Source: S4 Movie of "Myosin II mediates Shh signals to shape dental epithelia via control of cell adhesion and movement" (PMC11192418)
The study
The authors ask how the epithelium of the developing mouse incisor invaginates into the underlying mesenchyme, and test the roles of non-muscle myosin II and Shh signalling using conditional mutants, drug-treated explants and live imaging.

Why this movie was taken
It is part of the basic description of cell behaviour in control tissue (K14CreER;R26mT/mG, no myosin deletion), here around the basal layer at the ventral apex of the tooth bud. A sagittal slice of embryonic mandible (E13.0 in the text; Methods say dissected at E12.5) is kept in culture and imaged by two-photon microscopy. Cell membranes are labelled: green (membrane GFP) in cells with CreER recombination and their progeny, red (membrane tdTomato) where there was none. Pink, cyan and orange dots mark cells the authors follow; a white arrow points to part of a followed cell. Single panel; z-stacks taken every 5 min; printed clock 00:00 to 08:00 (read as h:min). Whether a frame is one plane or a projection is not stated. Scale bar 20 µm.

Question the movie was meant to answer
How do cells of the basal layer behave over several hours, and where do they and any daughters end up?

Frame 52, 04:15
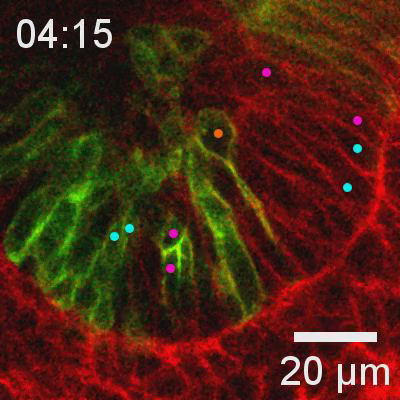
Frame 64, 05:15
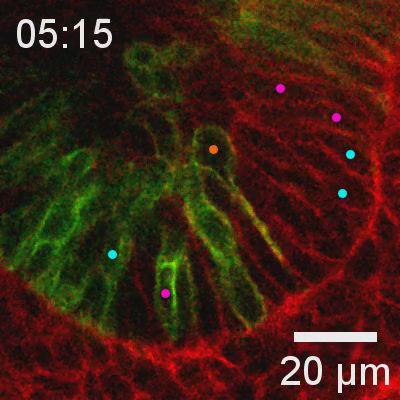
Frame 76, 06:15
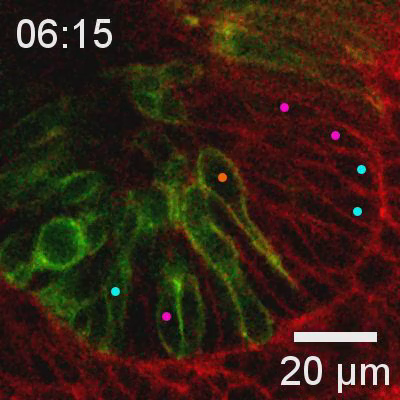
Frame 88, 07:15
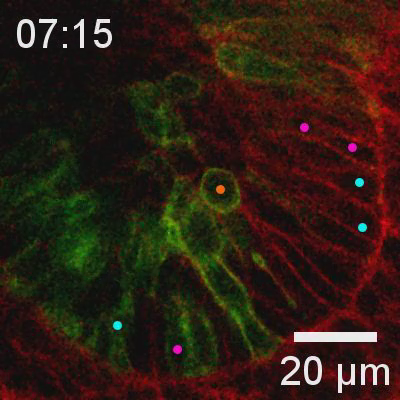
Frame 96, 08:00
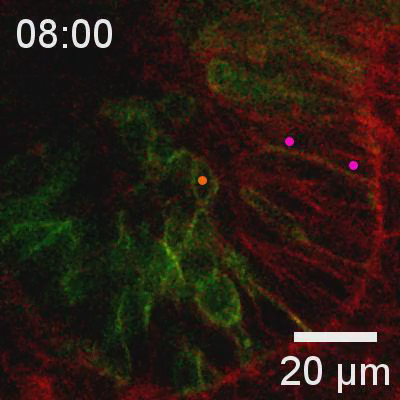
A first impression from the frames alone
The tethered cell empties its basal process, which beads and may pinch off from the body. Seen: the process thickens and is continuous with the body at 06:15-06:30. Its base narrows to a bright point at 06:45-07:00 (authors' arrow), and a swelling forms farther along. By 07:10 the body is smooth and round, with a compact bead several micrometres away and a thread running basally; no membrane link from body to bead is resolved. The bead is no longer distinct at 07:25. Inference: this resembles pearling of an emptied membrane tube, and possibly abscission that leaves a basal fragment behind. Shedding of part of a process would be an unusual way to leave a basal layer; a continuous mitotic tether is the plainer alternative.

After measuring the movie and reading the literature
Departing tooth cell's stalk beads while pulling out
In one cell leaving the basal layer of a mouse tooth bud, the body withdraws from a long stalk and the leftover stalk gathers into a bead on a thread, but the movie cannot show whether the stalk was cut or just left the focal plane.

What could not be tested comes first: this is one cell in one movie, without z-stacks or a cytoplasmic label, so neither emptying nor severing of its process can be proved.

A tooth bud thickens partly because basal cells leave their layer. Here one green cell, marked orange, starts with its body high in the tissue and a thin process reaching the basement membrane. The authors already report that it delaminates directly, and that their arrow follows the retraction of its body. The question is what happens to the process.

The first reader's description is mostly right. From about 05:25 the process widens, and by 06:15-06:35 it forms one wedge with the body. The wedge then withdraws: the authors' arrow closes from 21 to about 10.5 um from the marker in 15 minutes and then holds. At 06:50-07:00 a narrow neck separates the body from a swollen stretch of the remaining process. At a fixed brightness level that stretch shortens from roughly 10 to 4 um by 07:10 and widens slightly; its half-maximum length is noisier and not monotonic. A fine thread continues basally to a second small swelling. That a held membrane tube is losing its contents is inference.

Whether the process is cut cannot be decided. At 07:05 body and bead are joined. At 07:10-07:15 no sharp link is seen, but the gap carries diffuse green signal, about 30-69 levels at 07:10 against 19 on a control path, with a lowest point barely above control. This suggests that the link or the body's base lies just out of plane; stacks were taken every 3 um, and green cells elsewhere fade in and out over tens of minutes. Against this, nothing else changes abruptly at the step where the link is lost, the bead stays bright, and bead and body then move apart. From 07:20 another green band fills the gap, so the bead's fate is unreadable.

A mitotic tether does not fit: no division of this cell was seen. The three other movies opened follow daughters of divisions and hold no comparable event.

Basal-process retraction during delamination was reported earlier in the mouse molar placode; shedding of a tip is known at the apical end of neurons; swellings on retraction fibres are known in migrating cells (abstracts). What is left as new is the bead, a small detail of a described behaviour, in one cell. Severing, at about one in five, would be the interesting version; the authors' raw z-stacks at 06:45-07:30 could settle it.

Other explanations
1. True severing (0 of 1 shown; possible in 1 of 1). For: body outline rounds in one 5-min step, no sharp link, no abrupt focus change, bead and body move apart. Against: haze in the gap above control, slow z-drift, no z-stack, bead lost by frame 90, no lasting fragment followed. About 20-25%.
2. Bead and thread belong to a neighbouring GFP cell entering the plane. For: after 89 a GFP band fills the gap and joins the thread. Against: the swelling is followed on the orange cell's own process at 83-86. About 10% for the bead; about 40-50% for the band after 89.
3. Mitotic tether (first reader's plainer alternative). No division of this cell was seen in sampled frames 1-96, and the authors call it direct delamination. An earlier division before the movie cannot be excluded. About 5%.
4. Photodamage or death. For: over 7 h of two-photon imaging with fading signal. Against: smooth body outline to frame 91 and a neighbour rounding as for mitosis at 06:20. No death marker. About 5-10%.
5. Display artefact or splice. Registration is continuous; a straight edge at y about 241 in frame 87 fits a compression block (inference). Under 3%.

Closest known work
PMC4784948 (opened, passages), nearest: mouse molar placode with mosaic membrane GFP; its S6 Movie shows a tall central cell delaminating, with an arrow on 'formation and retraction of the cellular basal process'. Same: tooth epithelium, direct delamination, basal process retracting. Left as new: the swelling that compacts on the residual process and the thread beyond it, in 1 cell. That movie was not viewed, so it may show the same.
PMC5653239 (opened, passages): apical abscission in neural tube, with an abscised particle and a withdrawing process. Differs: apical end, neurons, demonstrated.
PMC8163813 (opened, passages): delamination in embryonic epidermis by time-lapse; no process beading in passages read.
PMC9950420, PMC10397319 (abstracts only): swellings on retraction fibres of migrating cells (migrasomes). Resemblance only; no marker here.
PMC13120672 (abstract only): hemidesmosomes and epidermal delamination.

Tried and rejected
Left GFP as a focus test: a cyan marker lay in the region; repeated without markers. Flank-cell intensity at frames 83-86 and the control path at 82-86 are contaminated by the white arrow; only 87-89 were used for the gap. First scale (0.215 um/px) included text; replaced by 82 px = 20 um. Half-maximum length of the swelling is not monotonic (9.0, 8.4, 2.6, 4.9, 3.4, 4.8 um at 83-88, split peak at 85), so the compaction rests on the fixed-level measure and the images. At a fixed level the bead lengthens again to 4.8 um at 88. Summed GFP of the swelling (about 17,000 to 11,000 at 84-87) was not used to argue loss of material. S2, S3 and S5 Movies show daughters after division, so they are not controls for this event.

